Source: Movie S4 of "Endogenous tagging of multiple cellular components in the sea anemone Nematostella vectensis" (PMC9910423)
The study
The authors use CRISPR/Cas9 to insert fluorescent protein sequences into the sea anemone's own genes, so that proteins of several cellular structures are labelled at their natural loci. They then image the tagged proteins in living embryos and polyps.

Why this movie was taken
It is one of several live recordings of the mNG::sec61b knock-in at different embryonic stages; this one is at the gastrula stage. Sec61b, a protein of the endoplasmic reticulum (ER), carries the green fluorescent protein mNeonGreen at its N-terminus. There is one panel and one channel, shown in grey, where brighter means more tagged Sec61b. No other marker is shown. The caption places the gastrulation hole at the centre of the field. No treatment is mentioned. The printed clock runs from 0.00 to 1042.76 s over 200 frames, about 5.2 s per frame if evenly spaced. Scale bar 20 µm. Whether each frame is a single plane or a projection is not stated here.

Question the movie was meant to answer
Where is tagged Sec61b found in the cells of a living gastrula, and does its distribution or the tissue around the gastrulation hole change over time?

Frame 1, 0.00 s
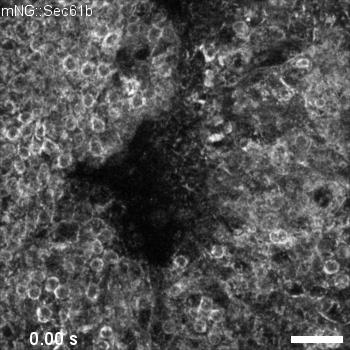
The cells of this gastrula are spread around the gastrulation hole, and each carries an ER made visible by tagged Sec61b. Sec61b is a small subunit of the Sec61 translocon, the membrane channel through which new secretory and membrane proteins enter the ER. It is anchored by its C-terminal end, so the N-terminal mNeonGreen should face the cytosol without entering the channel. Because the ER is continuous with the nuclear envelope, the tag outlines nuclei as well as the cytoplasmic network. In *Nematostella*, gastrulation is known to proceed mainly by invagination at the animal pole, where cells constrict their apices and fold inward, and the blastopore later becomes the mouth.

At this moment most cells seem to be in interphase: many show closed rings about 5–6 µm across, consistent with intact nuclear envelopes, set in a fine mesh of peripheral ER. The hole is an irregular, nearly signal-free space with cleft-like extensions between tissue lobes; faint specks on one side may be membrane from cells just out of focus. Rings are more crowded on one flank, probably because the optical section cuts the curved tissue at different depths. Some compact bright patches could be dense ER or cell debris. The recording will test whether ER organisation or the hole's margin changes over 17 minutes; one frame cannot show whether the tissue is moving.

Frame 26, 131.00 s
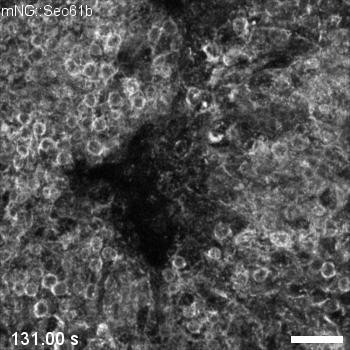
The cells lining the hole are shifting relative to the imaged section, while ER organisation within most cells stays the same. On the flank where only faint specks were seen, a closed nuclear-envelope ring and coarser ER strands now lie inside the former dim zone, and another ring has appeared just above it. This supports the earlier guess that the specks were membrane from cells just out of focus. The opposite margin and its clefts have barely moved, so the void looks narrower from one side only. These cells may be moving inward with the folding tissue, but a small axial drift would look similar, so this is not yet evidence of closure.

Many nuclei can be followed, moving about 1–2 µm with their envelopes closed, which suggests continued interphase. One compact bright patch beside the hole became a crescent around a dark round body within about a minute. Its ER is perhaps pressed against a vacuole or yolk granule, or the cell is dying or turning in the section.

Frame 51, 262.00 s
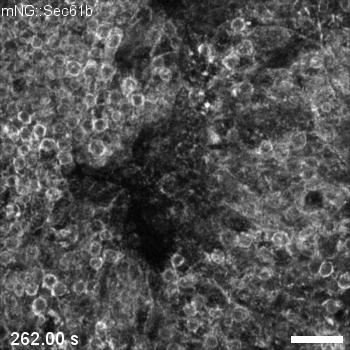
Cells around the hole keep entering the imaged section, now on the flank that was still at 131 s as well. ER strands fill much of the area below the side cleft, which thins to a narrow dark line, mainly in the second half of the interval. Nuclei bordering this margin and the hole's lower tip move only about 1 µm, so the rim is not visibly squeezing inward in plane. Deeper tissue rising, surface folding or axial drift would fit better. The ring noted inside the dim zone has faded while a fainter one appears below it, as expected if cells pass through the section.

The ER still forms closed nuclear rings and a fine mesh, with no clear division. Beside the hole, the crescent is a dimmer patch without its dark body, so turning or leaving focus is plausible, though death is not excluded. Farther out, a signal-free body became rounder, about 7 µm wide, and shifted several micrometres toward the hole; it may be a vacuole, a yolk granule or an ER-excluding mitotic spindle region.

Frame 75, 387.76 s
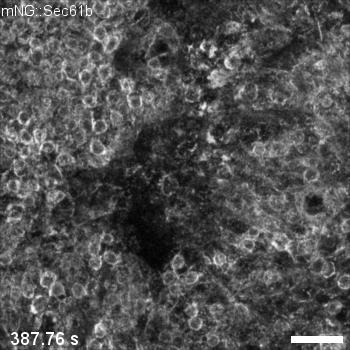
The tissue beside the hole is still changing within the section, but the rim is not contracting in plane. ER strands now replace most of the dark line left by the side cleft, so the signal-poor void is largely confined to the lower part of the hole. Rim nuclei remain about where they were, which again favours tissue rising or folding into the section, or axial drift. Away from the hole, a new nuclear ring appeared by about 304 s and persisted, while an ER-free pocket darkened between cells above the hole, so structures are not all shifting alike.

Most cells keep closed envelopes and a fine ER mesh. The large signal-free body persists inside a rounded ER halo about 12 µm wide; without chromosome or spindle labels, vacuole, yolk and mitosis all remain possible. The crescent beside the hole again borders a dark round body, favouring turning or focus change over progressive breakdown. Nearby, a bright, lobed ER-rich patch emerged in the last 40 s, perhaps debris or a cell entering focus.

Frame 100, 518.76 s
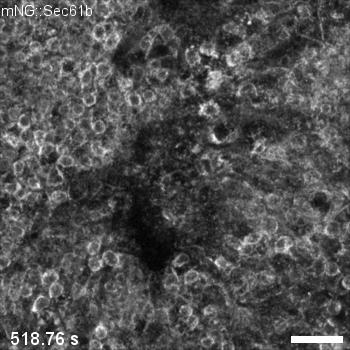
ER keeps filling the hole's dim upper zone and side cleft, but more slowly than before. The darkest area shrinks by about a fifth, against a third in the previous interval, and its lower part hardly changes. Nuclei bordering the lower tip move no more than 1–2 µm, so the rim is not closing in plane.

Beside the hole, the lobed patch opened briefly into a rough ring at about 440–450 s, then became a solid mesh again. Between it and the crescent, a bright ER cluster opened from about 460 s into a lasting ring about 6–7 µm wide. These are probably cells passing through the section rather than loose debris, though dying cells remain possible. The crescent stayed cupped around its dark body.

On the opposite flank, a nuclear ring became an open angle by about 410 s, and by about 480 s an ER-free pocket some 4 µm wide lay in its place. Its envelope may have broken down as the cell entered mitosis, or the nucleus may have left the section beside a vacuole or gap. The large signal-free body drifted 1–2 µm away from the hole without producing daughter nuclei.

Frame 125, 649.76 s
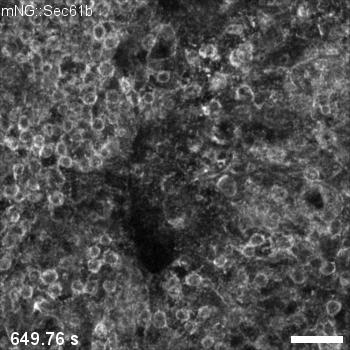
Cells on the flank beside the hole keep changing places in the imaged section while the void changes little. Within that flank, a short ER-rich streak seen by about 590–610 s widened into an oval outline about 7–8 µm long. This is probably a large nucleus, or a whole rounded cell, entering focus; an envelope re-forming after division is possible, but no sister nucleus appears.

On the opposite margin, a rim nucleus that had been a closed ring for about eight minutes opened into a cup by about 535 s and a V-shaped fragment by 600–625 s. Its envelope may be breaking down at the start of mitosis, or the nucleus may be tilting out of the section. At the lower tip, one rim nucleus blurred after about 530 s. The ER-free pocket beside it, already present between two nuclei, stayed open, so it did not replace the nucleus.

The large signal-free body turned from round to wedge-shaped, mostly after about 610 s. A stiff yolk granule is now less likely than a deformable vacuole or a gap between cells, although a new section plane could also reshape it. The crescent's dark body lost definition over the last 20–40 s.

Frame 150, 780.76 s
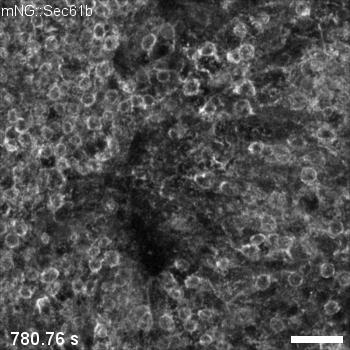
On the margin opposite the changing flank, an ER-free pocket now occupies the place of the rim nucleus that had opened. It cleared from about 700 s and is roughly 5–8 µm wide by about 760 s, edged by bright ER. Envelope breakdown at mitosis would do this: in fly embryos, ER gathers around the nuclear and spindle space once the envelope has broken down [PMC4331435]. A vacuole or gap entering the section remains possible, and no daughter nuclei are visible. Farther out on the same flank, the earlier pocket has widened to about 10 µm.

Beside the hole, cells are still passing through the section. The large oval outline narrowed to a bright crescent by about 710–740 s and then faded, as expected of a nucleus or rounded cell leaving focus. Above the hole, a hazy ER patch resolved into a closed nuclear ring by about 740 s.

At the lower tip the ER-free pocket stays open and the neighbouring rim nucleus remains blurred. The large signal-free body was round again by about 710 s, then dimmed, so its wedge shape was weak evidence for a deformable structure. The void has shrunk again by about a sixth, but its tip has not moved, so in-plane closure remains unsupported.

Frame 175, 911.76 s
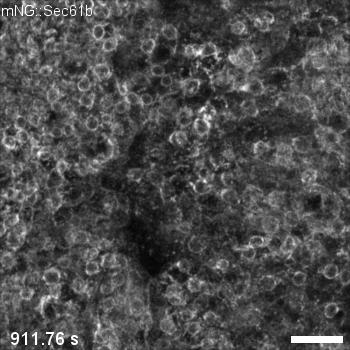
Cells beside the hole are still passing through the imaged section, now mostly near its upper side. One hazy ER patch there had resolved into a ring by about 802 s, with a bright inner outline that was clearest around 850–870 s. This could be a small rounded cell with its nucleus inside, a folded nuclear envelope or an engulfed fragment. About 10 µm away, a second ring emerged below a bright ER cluster and was clear by about 890 s. Their staggered appearance argues against sister nuclei. Farther above the hole, one nuclear ring was joined by a neighbour between about 823 and 849 s without first opening, too quickly for an ordinary division, so overlapping nuclei coming into focus are more likely.

The two ER-free pockets on the opposite flank, which arose where nuclear rings had been, persist without daughter nuclei. At the lower tip the ER-free pocket is still open and the rim nucleus beside it looks ring-like again by about 885 s, so that nucleus was probably only out of focus. The void loses more of its upper part while its tip stays in place. The large signal-free body, dim at 781 s, is sharply dark again, suggesting its earlier fading was a focus change rather than collapse. Elsewhere, closed envelopes and fine ER mesh persist.

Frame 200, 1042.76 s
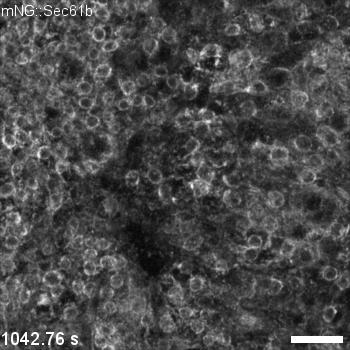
Cells around the hole's upper part are still being exchanged in the imaged section. The bright nuclear ring there dims from about 975 s, and the neighbour with the double outline is gone by then, more consistent with leaving focus than with a lasting engulfed fragment. At the mouth of the side cleft, a hazy ER patch resolves into a closed ring by about 1000 s, and a second ring is clear beside it by the end. Nuclei thus lie where the void showed almost no ER at the start.

On the flank farther out, a few meshy ER patches become ring-like between about 955 s and the end, while one nucleus nearby fades and others stay sharp. The cells there are probably shifting individually, since a common focus change would affect them alike. The large signal-free body is joined by a second ER-poor lobe from about 980 s; together they span about 12–13 µm inside a smooth ER arc, perhaps one rounded cell or two adjoining spaces.

The hole's lower tip stays in place. Both pockets on the opposite flank remain undivided and wider than before. Several nuclei well away from the hole have kept closed rings throughout, moving little more than 2 µm. A uniform focus drift larger than about a nucleus is therefore unlikely, so the hole's filling is probably local tissue movement.

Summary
The gastrula's cells carry tagged Sec61b in one continuous ER, comprising a cytoplasmic mesh and the nuclear envelope. They surround a hole that, in *Nematostella*, forms as apically constricting cells at the animal pole fold inward [PMC3035026] and later becomes the mouth.

At 0 s the hole is a broad, signal-poor void with a side cleft. ER specks, then strands and mesh, and finally closed nuclear rings appear in its upper part. Filling is fastest up to about 390 s, slows between about 520 and 650 s, and never reverses overall. By 1043 s the dark area is roughly a fifth to a quarter of its starting size. The lower tip moves only about 2 µm, little more than the tissue around it. This suggests cells moving or folding through the section rather than the whole rim contracting in plane.

Most nuclei keep closed envelopes, as expected in interphase. Two nuclear rings on one flank open and are replaced by ER-free pockets, but no division is seen through to two daughter nuclei.

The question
The movie answers this partly. Sec61b localisation is clear: at every time shown, the tag marks nuclear envelopes and the ER mesh and is weak inside nuclei. No sustained, tissue-wide redistribution appears; most local brightening and ring formation fits cells changing focus.

The tissue around the hole does change. Comparing 0, 262 and 1043 s shows ER and nuclei filling much of the upper void and side cleft. Several nuclei far from the hole keep closed rings for the whole recording, so a uniform focus drift of more than about one nuclear diameter is unlikely. Local tissue movement is the better reading, but tilting and smaller drift remain possible. A single view without depth information or a membrane marker cannot show that this movement is invagination, so progress of gastrulation is neither demonstrated nor excluded.

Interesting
1. ER-free spaces with ER-rich surrounds about 12 µm wide persist for minutes. One lies far from the hole from the first frame to the last. Two others arise where closed nuclear rings had been, one from about 480 s on the flank and one from about 700 s on the hole's margin. They could be mitotic cells excluding ER from the spindle, vacuoles or gaps. In the dividing blastomeres of another movie of this knock-in, ER gathers in bright masses where nuclear rings later appear; no such pair is seen here. Confidence is high that ER is excluded, low on cause. Tagged histone and tubulin, filmed for longer, would test this.

2. The void fills mainly from its upper part and side while its lower tip stays fixed, and specks precede nuclei there, as if the section passed from cell cortex to cell body. Invagination could be asymmetric, or the tissue tilting. Confidence is high for the pattern, low for the mechanism. Volumetric imaging with a membrane marker and fixed reference points would distinguish them.

3. Bright, compact ER clusters and cupped profiles recur beside the upper hole. They could be ER-rich secretory cells, dying cells or engulfed fragments. Confidence is moderate that they recur there, low on identity. Secretory-cell reporters, a cell-death marker and a lysosomal dye would help.

